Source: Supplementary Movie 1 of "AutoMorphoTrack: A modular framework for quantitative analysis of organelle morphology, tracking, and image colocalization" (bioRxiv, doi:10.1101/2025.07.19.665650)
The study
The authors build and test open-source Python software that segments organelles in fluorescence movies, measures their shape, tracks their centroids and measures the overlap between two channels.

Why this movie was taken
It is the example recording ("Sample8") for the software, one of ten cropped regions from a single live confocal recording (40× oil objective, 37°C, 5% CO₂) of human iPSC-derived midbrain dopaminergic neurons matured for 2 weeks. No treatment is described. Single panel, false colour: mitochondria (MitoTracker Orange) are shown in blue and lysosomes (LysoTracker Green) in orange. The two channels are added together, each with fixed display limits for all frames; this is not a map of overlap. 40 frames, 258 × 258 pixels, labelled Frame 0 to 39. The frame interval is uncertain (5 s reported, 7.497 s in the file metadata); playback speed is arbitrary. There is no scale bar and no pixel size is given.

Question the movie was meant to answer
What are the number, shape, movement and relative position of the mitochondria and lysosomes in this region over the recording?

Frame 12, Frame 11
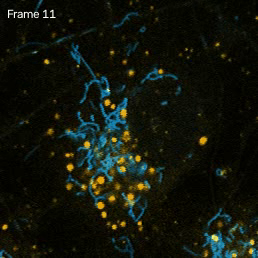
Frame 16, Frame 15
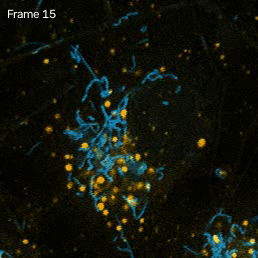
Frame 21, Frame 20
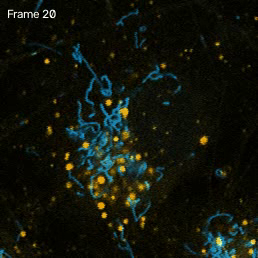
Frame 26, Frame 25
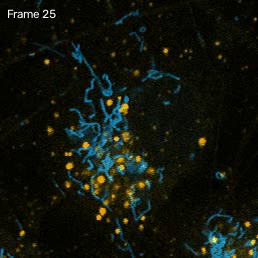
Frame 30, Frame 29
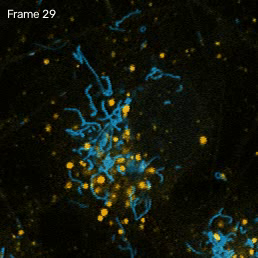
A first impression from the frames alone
Two separate mitochondria become ring-shaped and stay rings while the tubular network stays elongated. Seen: the top one is a compact body at clock Frame 0, looks hollow around Frame 10, and is an open ring from about Frames 20-21 to 39. The one beyond the nucleus is clearly ring-shaped from about Frame 14. They are far apart, yet both change in the same direction and neither visibly reverts, while neighbouring tubules stay long. Established: in other cells mitochondria become rings or indented spheres within minutes of depolarisation or oxidative stress, and small detached mitochondria are plausibly more vulnerable. Inference: local stress, perhaps from imaging light, may reach isolated organelles first. Rotation or curling of a short rod into view could look the same.

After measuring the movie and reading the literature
One mitochondrial ring was there from the start
Two small isolated mitochondria look like rings in this one neuron movie, but one of the two is already a ring in the first frame, and the movie cannot tell whether the other truly opens or simply tilts to face the camera, so it does not show mitochondria being turned into rings by stress.

Mitochondria can form rings or cups, and these are often read as signs of stress. The first reader saw two separate mitochondria become rings in an untreated human dopaminergic neuron and suggested that imaging light might strike isolated organelles first.

That cause cannot be tested here: there is no light-dose series, no potential readout and no z-stack. What can be tested is whether two mitochondria really became rings. Only one of the two changed.

The mitochondrion beyond the nucleus is already a closed ring at clock Frame 0. Its rim exceeds its centre in all eight directions by at least 32 grey levels, as deep as at Frames 20 and 39 (35), while 30 control windows on background and rods never exceeded 10. The paper's own Frame 0 picture and mitochondria-only panel show the same hole. It blurs for about ten frames and again at Frame 17, then returns, so the hole also does not simply persist. Movement through the focal plane is the simplest inference.

The top mitochondrion does change. Its long half-axis stays near 2.4 px while its short half-axis grows from 1.5 to 2.0 px and its centre darkens. A closed hole is detected in 0 of the first 20 frames and 7 of the last 20. This looks like opening, but simulated rings of the early size and blur also go undetected, 60 of 60, so a narrow tilted ring could have been there all along. The faint slit in the published Frame 0 picture fits that. Against tilt, the late hole is shallower than an open ring predicts, so a cup that rounds up remains possible. A model preference for rings in 6 of 10 early frames is weak, because a rod and a lysosome also passed. I put tilt at 0.5 and true opening at 0.35.

The stress reading gains nothing further. Mitochondrial signal does not fall, the top object's brightness follows the field, and the network stays tubular. Uncoupler-driven rings instead appear in most mitochondria within minutes (PMC5762872).

The paper pictures both objects without comment, and its plotted descriptors cannot register a hole. Its only other movie shows endosomes, so repetition is untestable.

Ring, lasso and cup-shaped mitochondria are well described. Nothing new is established. The native 16-bit file, z-stacks and the other nine crops would settle the top mitochondrion.

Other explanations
1. Top body truly opens, rounds up or becomes an indented cup, cause unknown: 0.35. For: monotonic trend of short axis and centre, closed hole in 7/20 late and 0/20 early frames, shallow late hole. Against: constant long axis; the early test had no power to see a narrow ring.

2. Top: change mostly of focus or sharpness: 0.1. For: fitted blur falls from 1.04 to 0.90 px, the lower bound of the fit. Against: the outline also becomes rounder.

3. Top: rod curling into a ring: 0.05. No open-C stage or free ends seen.

4. Light or depolarisation turning isolated mitochondria first into rings, both objects: 0.03; for the top one alone perhaps 0.05, included in rival 1. Against: 1 of the 2 examples predates the recording; mitochondrial signal does not fall; some short rods remain rods. Untested: cause.

5. Compression or noise making late rings: 0.02. It does limit the early reading of the top object.

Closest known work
PMC5762872 (opened in passages), nearest: CCCP turns most mitochondria into ring-looking bodies within 10 min, most being indented spheroids. Same: ring appearance in live fluorescence that may be a cup. Differs: drug, widespread, cultured non-neuronal cells; here 2 untreated bodies, 1 already a ring.

PMC12377718 (opened): lasso and donut mitochondria tracked at 5 s for 10 min. Same: loop shapes form over such times. Differs: gastric cells, RHOA or hypoxia.

PMC11853634 (opened): laser-induced reversible pearl-necklace mitochondria with red dyes. Differs: network-wide, another shape, Drp1 knockdown fibroblasts.

PMC7985376 (opened): mitochondria-lysosome contacts in human iPSC dopaminergic neurons, mean minimum 88 s; relevant only to the lysosome beside the right ring.

Abstract only: PMC10624822 (donut mitochondria, worm), PMC5320486 (spherical mitochondria in neural cells under oxidative stress).

Left as new: nothing established; only that ring-like mitochondria appear in this untreated neuron recording.

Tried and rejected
Thresholded core/rim ratio: too coarse. Ring-versus-solid fit score as proof: rejected because a rod and a lysosome also passed. Closed-hole test as proof that the top object had no early hole: rejected because simulated early rings fail it too. Mean images of the top object: weak (-3 to -2 before Frame 20, 3 to 5 after), blurred by imperfect alignment. Whole-field hole counts: dominated by loops in the dense network and miss the top ring. Local sharpness of the right object: no clear trend, so focus movement rests on visible blur. Several literature searches returned mostly unrelated papers.

